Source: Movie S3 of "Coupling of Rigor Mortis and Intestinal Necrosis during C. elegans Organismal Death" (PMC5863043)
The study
The authors kill young adult worms with lethal stress (the organic peroxide tBOOH, or heat), or follow worms dying of old age, and film body shape, muscle and intestine during death.

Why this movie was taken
It looks closely at the head of a young adult hermaphrodite during death, where the pharynx meets the anterior intestine. One panel: a transmitted-light image with red and blue fluorescence overlaid, head at left. Blue is intestinal autofluorescence, which an earlier study linked to contents released from gut granules and used as a marker of intestinal necrosis. Red appears to mark the pharynx (probably pmyo-2::mCherry, strain VK689; the caption does not say). The killing agent is not named for this movie, but is probably 14% tBOOH. Real time is 34 min over 68 frames, so about 30 s per frame. No clock or scale bar is seen in the frames checked.

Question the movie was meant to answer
Do the shape and position of the pharynx relative to the anterior intestine change during death, and does blue fluorescence change, where and when?

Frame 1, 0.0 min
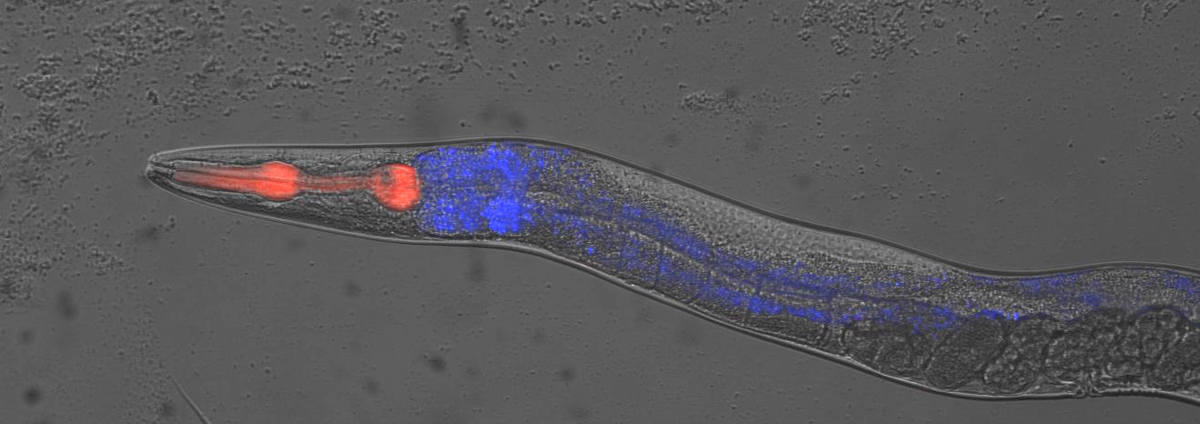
The worm's feeding tube runs from a muscular pharynx into an intestine of 20 epithelial cells, starting with a ring of four. The pharynx sucks in and grinds bacteria, then passes them through a small valve into the gut. Body-wall muscle pulls on a cuticle held taut by internal pressure, so strong muscle contraction could shift the organs inside. Intestinal cells carry gut granules, acidic lysosome-related organelles that store fluorescent anthranilate glucosyl esters. In earlier work, death-associated fluorescence usually began in the first cell ring and spread rearward, needing calcium passage through the gap-junction protein INX-16; granule rupture was thought to brighten the compounds by relieving quenching in the acidic granule (PMC3720247). The movie asks whether muscle and gut failure appear together at the pharynx–intestine junction.

For now the anatomy is intact. The marked pharynx lies straight, with its two bulbs well separated by a slender isthmus and the terminal bulb abutting the intestine. The cuticle is smooth, and embryos fill the uterus further back. Autofluorescence is strongest and grainy in the most anterior gut, probably the first cell ring, and weaker in two bands flanking the lumen. The graininess suggests that many granules still hold their contents, but a single frame cannot show whether the bright anterior cells are normal or already starting to fail.

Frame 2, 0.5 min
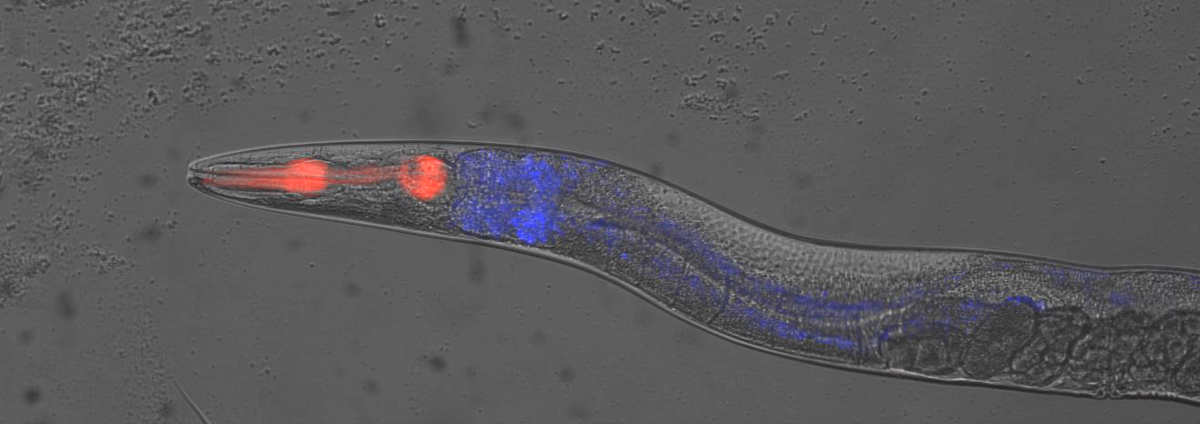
The worm is still alive enough to move: its head has drawn back by about a seventh of the nose-to-gut distance and the bend behind it has deepened, while the surrounding debris stayed put. This takes working body-wall muscle, and the differing bends along the body argue against a uniform, whole-body contraction so far.

The pharynx has shifted slightly within the head. The terminal bulb, which was pressed flat against the intestine, is now rounder and separated from it by a narrow gap, probably occupied by the valve. Bulb spacing is nearly unchanged and the isthmus is intact, so the organ seems to have slid forward rather than been squeezed. Pressure changes or slack during movement could do this, as could a slight roll or focus shift, so it need not be part of dying.

The gut cells still look granular, with no sign of granule contents being released yet. Their autofluorescence has fallen by about a third, to a similar degree next to the pharynx and further back. A loss shared along the gut suggests bleaching by the excitation light more than a change in any one group of cells, though focus could contribute.

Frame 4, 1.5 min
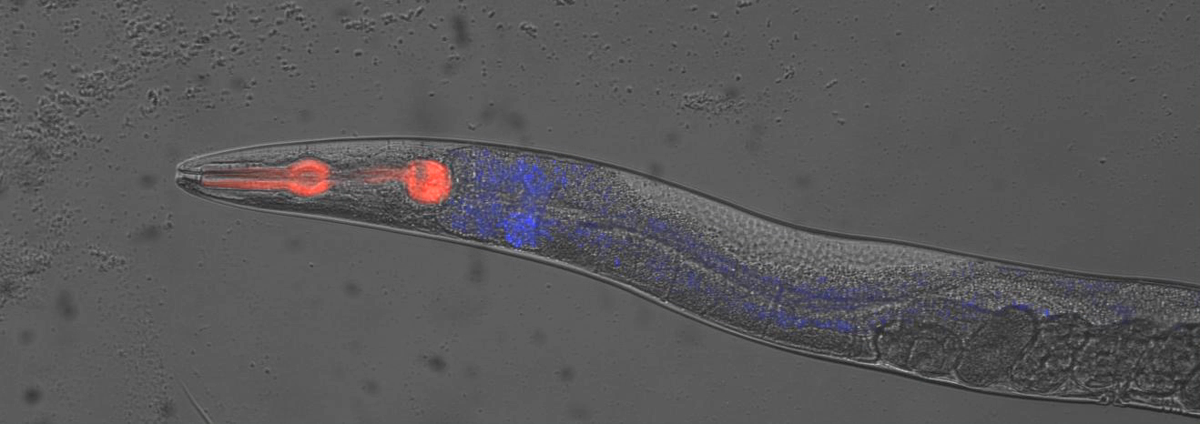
The worm is relaxing out of its earlier bend: most of the head's forward movement comes in the first half minute, and the body behind it continues to straighten afterwards. The smooth outline and lack of overall shortening argue against a sustained body-wall contraction, though slackening muscle and ordinary movement both fit.

The pharynx has settled back relative to the head. The nose and front of the gut moved forward while the bulbs nearly held their place, so the terminal bulb again meets the intestine, with bulb spacing little changed. This reversal supports the earlier gap being a passing shift during movement rather than the start of death-related displacement. The anterior bulb now shows a clear centre, perhaps an opened lumen, but a new focal plane would look the same.

Gut autofluorescence has dimmed again yet stays grainy, brightest in the same anterior patches. It is now about 60% below the start at the front of the gut and only slightly less reduced further back. Such an even, step-by-step loss is most simply bleaching of dye still held in granules; no necrotic rise or spread is visible.

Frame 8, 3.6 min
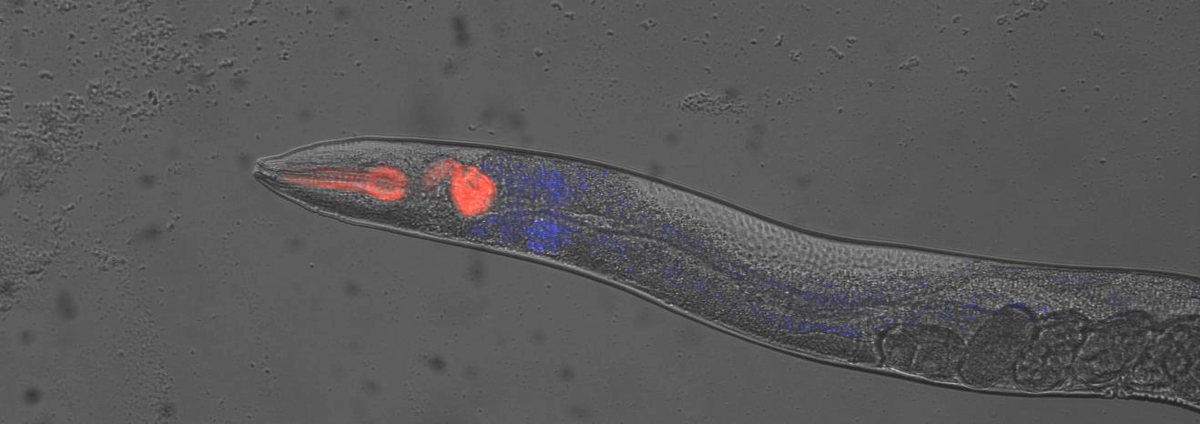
The head is now shortening along its length, probably because body-wall muscle is contracting on all sides at once. The nose barely moves at first, then draws back faster with each of the last two steps, leaving the nose-to-gut distance almost a fifth shorter. The embryos further back hardly shift, so the contraction is concentrated anteriorly. Unlike the earlier head withdrawal, this one deforms the pharynx, though it is too soon to say whether it will be sustained.

The pharynx appears to be passively compressed: its own muscle filaments run mainly radially and open the lumen rather than shorten the organ. The corpus keeps its length while the bulbs come over a quarter closer together. The slender isthmus takes up the strain by buckling, and the terminal bulb tilts and pushes back into the anterior gut.

Gut autofluorescence stays grainy and loses almost half of its remaining strength, at the front and further back alike, as continued bleaching would produce. The mechanical change therefore precedes any visible sign of intestinal necrosis.

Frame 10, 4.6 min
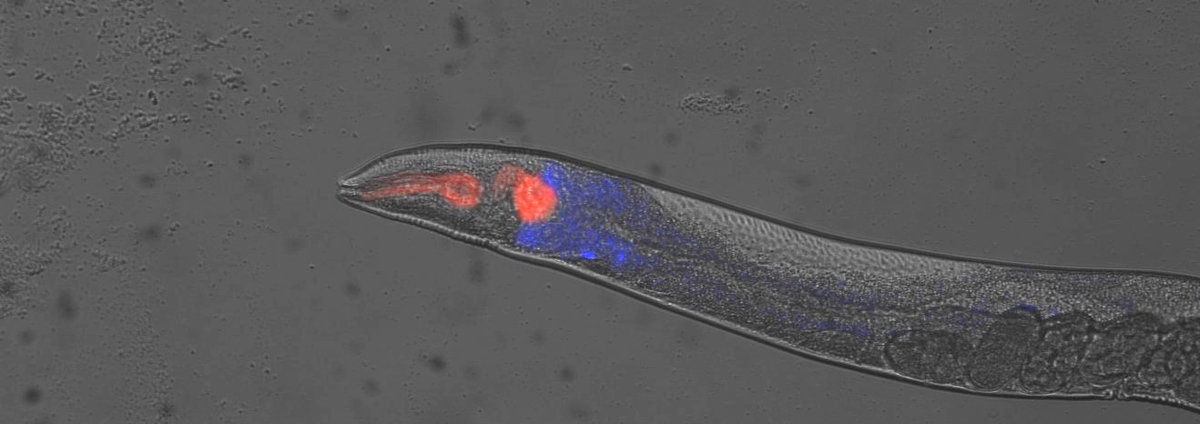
The anterior gut now shows its first clear sign of failing, after the head contraction began. Autofluorescence rises slightly in the first half minute and then strongly, mainly in cells flanking the terminal bulb, probably the first ring. These were the dim parts of the anterior gut; now they are among the brightest, with a more continuous glow. That fits granules releasing anthranilates into less acidic cytoplasm. Compression could also concentrate intact granules, but the abrupt local rise makes early necrosis likely. The gut further back stays dim, so no posterior wave has begun.

Body-wall contraction continues but is slowing: about two-thirds of the nose's retreat comes in the first half minute. The cuticle wrinkles around the head, as expected when muscle shortens beneath it, and the embryos barely move. The bulbs draw only a little closer, the isthmus stays buckled, and the corpus begins to bow. The terminal bulb sinks into the gut front, whose cells now wrap around its sides.

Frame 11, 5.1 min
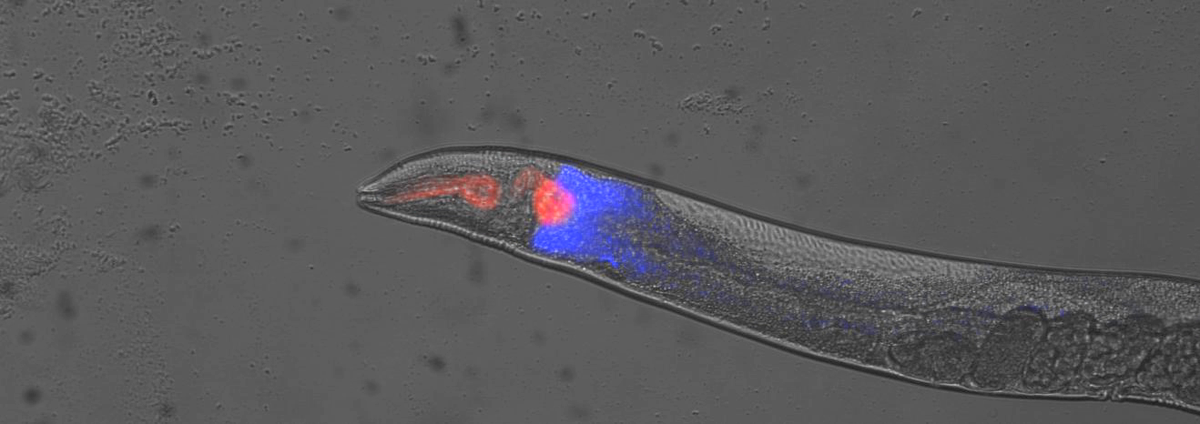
The anterior gut cells are now almost certainly undergoing necrosis. Within half a minute, autofluorescence rises at least two- to threefold in the cells cupping the terminal bulb and just behind it, and the separate grains give way to a nearly continuous glow, although clipping of the brightest areas helps hide any remaining grains. This gut shortens only slightly, far too little for packed intact granules to explain the rise. Mass granule rupture, releasing anthranilates into the cytoplasm, fits better. The sharp front edge and dark space around the pharynx suggest that outer cell membranes still hold the contents. The glow fades rearward and the gut near the embryos stays dim, so failure remains anterior, perhaps in the first one or two rings; calcium spread could carry it onward.

Body-wall contraction continues, but the strain has shifted. The nose and both bulbs move back by nearly equal amounts, so bulb spacing holds and the isthmus stays buckled. The pharynx now acts like a plunger, pressing the failing gut toward embryos that have barely begun to shift headward.

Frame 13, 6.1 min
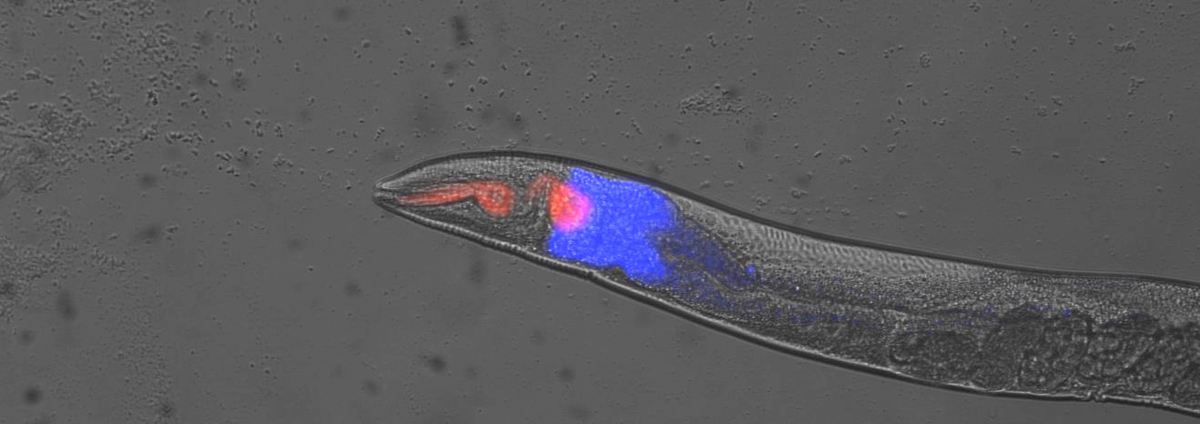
The wave of necrosis has moved rearward through the anterior gut, apparently a cell at a time. In the first half minute the glow fills the cells just behind the terminal bulb and stops at an abrupt step. In the second, the dimmer patch beyond that step on the ventral flank brightens to match. The rear edge is now sharp and lobed, as expected if it follows cell borders, probably with the second ring recruited. Dye leaking freely through the tissue should give a smooth gradient. Relayed granule rupture, perhaps triggered by calcium through gap junctions, fits better, though calcium is not imaged here. The gut beyond is only faintly fluorescent, and near the embryos it stays dim.

Body-wall contraction is slowing in the head and starting in the midbody. Most of the nose's further retreat comes in the first half minute, while the small ventral notch that is probably the vulva is drawn headward in both steps, faster in the second. The bulbs follow the nose with their spacing nearly unchanged and the isthmus still buckled. The gut between pharynx and vulva is thus squeezed from both ends, shortening by about 6%. That is too little to brighten intact granules so strongly, but compression as a trigger cannot be excluded. Overlap with the terminal bulb grows, probably from surrounding gut cells or glare rather than pharyngeal necrosis.

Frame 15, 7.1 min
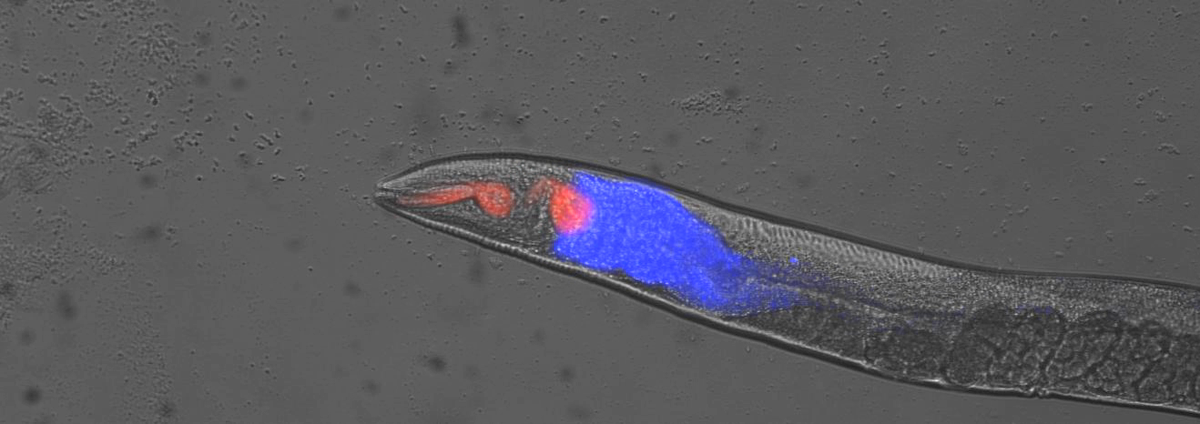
The next anterior gut segment has now joined the necrosis, in two stages. In the first half minute the bright rear edge advances little, while the cells beyond it gain a diffuse, moderate glow. The boundary between these two fairly even levels is abrupt. In the second half minute the moderate cells brighten sharply to match their neighbours, and a fainter glow appears in the tapering gut behind. That sequence suggests each cell leaks anthranilates from a few granules before most rupture, consistent with a relayed trigger such as calcium, though slow dye passage between cells could add to the faint early phase.

Body-wall contraction is now almost wholly in the midbody. The nose and both bulbs hold still, while the embryos are drawn toward the head, faster in the second half minute, and crowd together as the nose-to-vulva region shortens by about 8%. Muscle contraction therefore runs ahead of visible necrosis, since the gut beside the embryos remains dim. The isthmus stays buckled, and the overlapping signal on the terminal bulb shrinks, arguing further against pharyngeal necrosis.

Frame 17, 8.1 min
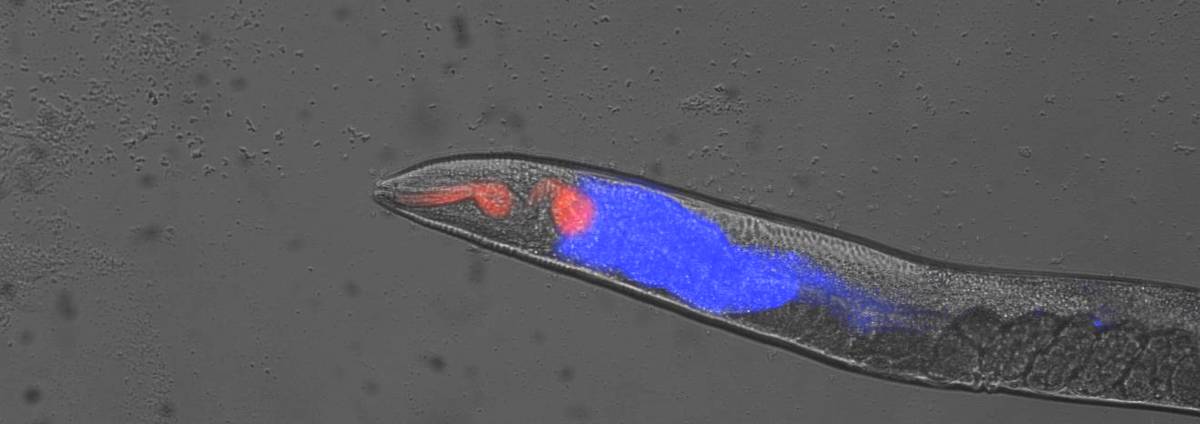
Necrosis is still passing rearward cell by cell, now with visibly different timing between neighbours. In the first half minute, the cells at the previous rear edge finish brightening while the gut flanking the lumen beyond gains a grainy glow. In the second, one cell on the ventral side fills abruptly, while its neighbour across the lumen stays moderate and granular. That step across the lumen supports each cell rupturing its granules in turn, probably on a relayed trigger such as calcium. The filled cell's smooth, rounded rear outline is weaker evidence, because much of it lies against dark, non-fluorescent reproductive tissue and so marks the edge of the gut itself. Further back, a weak patch strengthens over both steps, resembling the faint phase that preceded earlier ruptures.

Body-wall contraction continues in the midbody, slowing a little: the probable vulva is drawn headward by about 5% of the nose-to-vulva length in the first step and 3–4% in the second, and the embryos are squeezed narrower. The gut beside them shows only isolated bright grains, so contraction still leads necrosis there. The nose and pharynx hold nearly still, with the isthmus buckled, suggesting anterior muscle remains contracted rather than relaxing.

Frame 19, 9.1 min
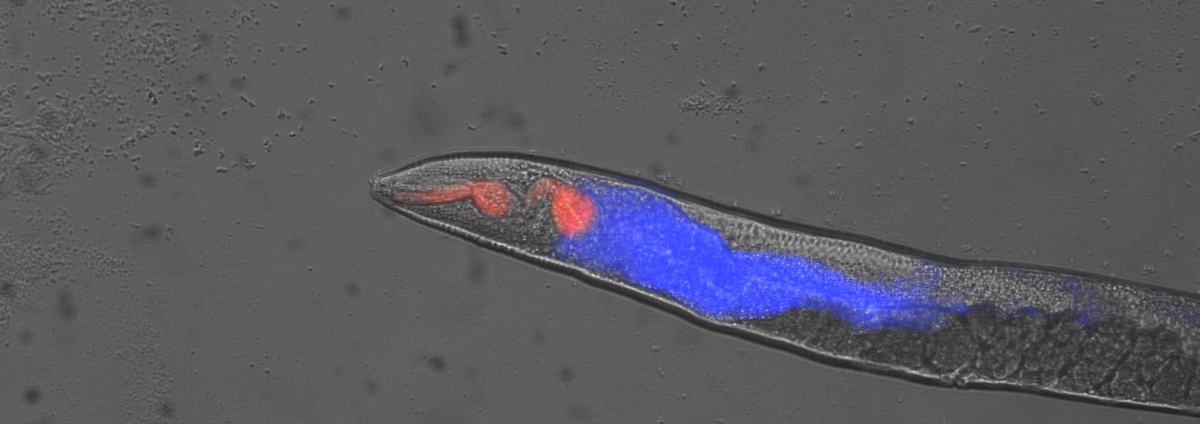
The necrotic wave keeps moving rearward while the cells that failed first start to lose their signal. In the first half minute, the lagging cell across the lumen brightens to match its neighbour, and the tapering gut behind begins to fill. In the second, that brightening extends to the first embryos, and weak, grainy patches strengthen in the gut alongside them. This again fits an early leak before mass granule rupture, perhaps calcium-relayed. The new rear edge is graded, however, so some dye passage between cells or overlapping timing is possible.

Around the terminal bulb, autofluorescence turns dimmer and mottled, visibly in the second half minute; clipping could have hidden an earlier start. Bleaching is a strong candidate, because intact gut lost over three-quarters of its signal in the first 3.6 min, and these cells have been glowing longest without visible fresh release. Leakage of anthranilates through failing membranes would look similar.

Midbody contraction is nearly over: the probable vulva moves headward mainly in the first half minute. The nose and buckled pharynx stay almost still, so the head has not relaxed.

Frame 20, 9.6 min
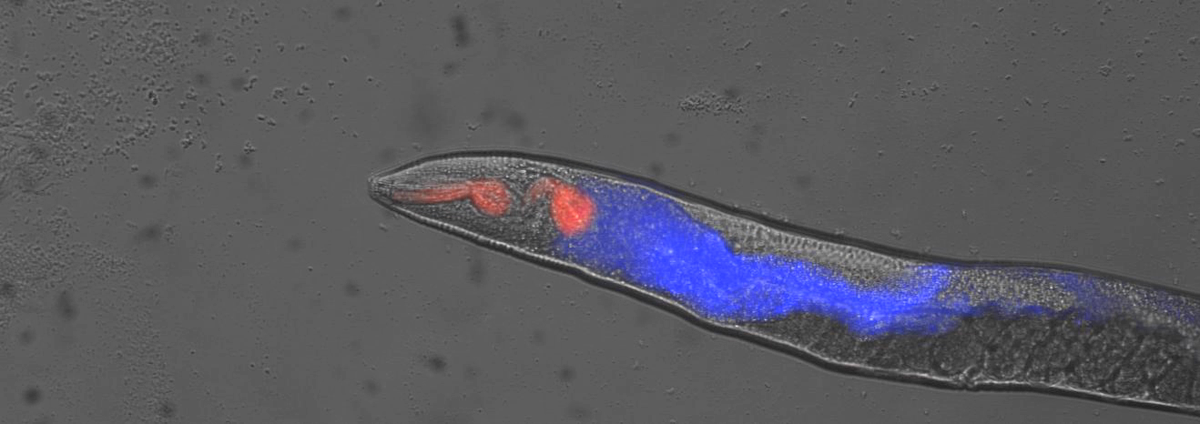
The necrotic wave has reached the gut above the first embryos, and again the two flanks differ. The side away from the embryos brightens strongly out to the body wall, ending at a fairly abrupt rear border, while the side against the embryos stays dimmer and granular. The border coincides with the front of a coarse-grained, rounded stretch of tissue. It could be a cell border within the gut, favouring a cell-by-cell trigger, or the edge of gonad or another structure displacing the gut; dye passage is not excluded. Past this dim stretch, grainy patches strengthen, linked to the main front only by a thin glowing strip along the embryos, so early leakage may be starting in cells ahead of the front.

The cells that failed first keep losing signal, by almost a third in half a minute just behind the terminal bulb, consistent with bleaching or leakage of released anthranilates.

The probable vulva shifts slightly tailward, reversing its earlier movement, while the nose and buckled pharynx hold still. Midbody muscle may be starting to relax, or contraction further back may be pulling on it.

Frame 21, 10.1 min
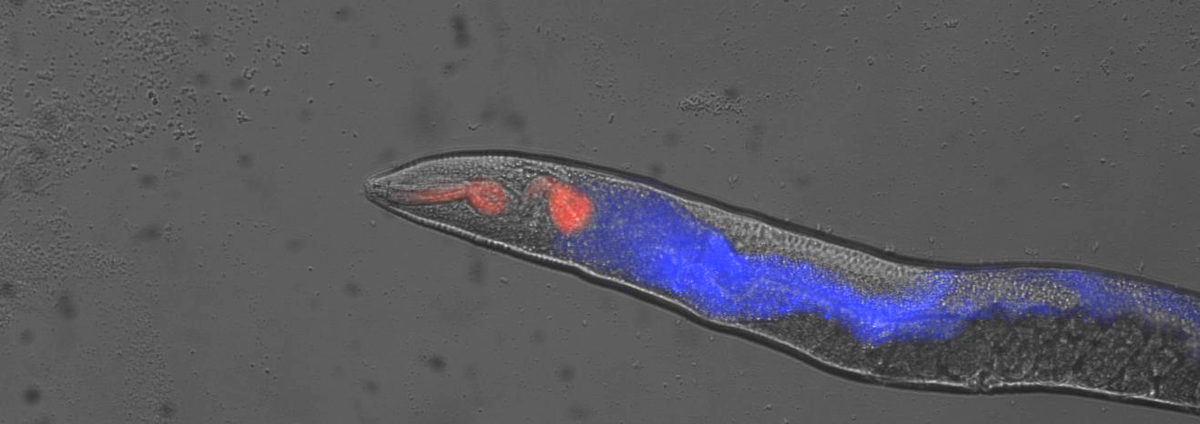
The gut alongside the embryos is now joining the necrosis. Its scattered grainy patches become a stronger, more continuous glow reaching rearward, again the faint-then-bright sequence seen further forward. Yet the coarse-grained stretch between this region and the main front stays largely dark on the side away from the embryos. The thin strip of gut along the embryos glows past it, so the trigger could be travelling there while gonad or another structure occupies the dark part. A separate focus behind the front is also possible: in earlier work on adults, a second focus of death fluorescence sometimes appeared in the midbody (PMC3720247). Late-failing cells would be a third explanation.

The earlier-failed cells keep fading: the mottled zone behind the terminal bulb grows and dimming now reaches the next segment. Leakage through failing membranes or bleaching both fit.

The probable vulva moves further tailward while the nose and both bulbs edge forward, so the front half lengthens by a few per cent, mainly in the midbody. This points to early muscle relaxation there, though contraction further back could also stretch it. The bulbs move together and the isthmus stays buckled, so the pharynx is carried along without being decompressed.

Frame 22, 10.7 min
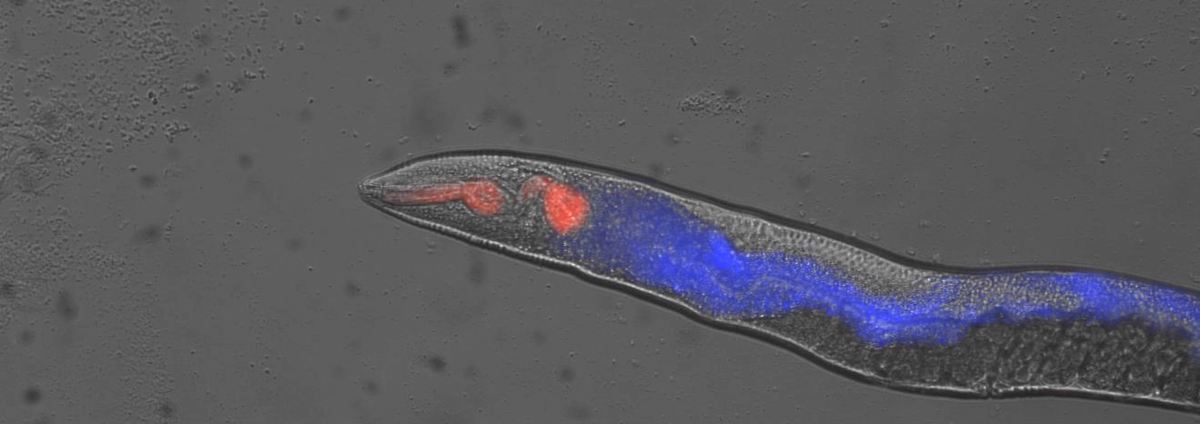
The gut beside the embryos keeps failing while the front gut loses its signal. Along the embryos, the glow nearly doubles in its brightest part and becomes a broad, smoother patch reaching rearward, as expected when granules rupture en masse. The coarse-grained stretch ahead of it brightens only to about a quarter of that level. Because it rises in step with its glowing neighbour, scattered or out-of-focus light could account for it as well as leakage from cells within it, so it is not evidence of delayed failure.

Fading now covers most of the anterior gut, roughly in the order the cells failed, leaving one bright patch at a flank and making the pale lumen borders easier to see. The neighbouring gonad, with its honeycomb of germ cells, stays dark, so any anthranilates leaking out do not visibly collect there; dilution or bleaching remains possible.

The nose edges forward and the probable vulva moves tailward again, lengthening this region by another 2–3%. Repetition strengthens the case for muscle relaxation, though pulling from behind could contribute. The bulbs travel forward together, with the isthmus still buckled.

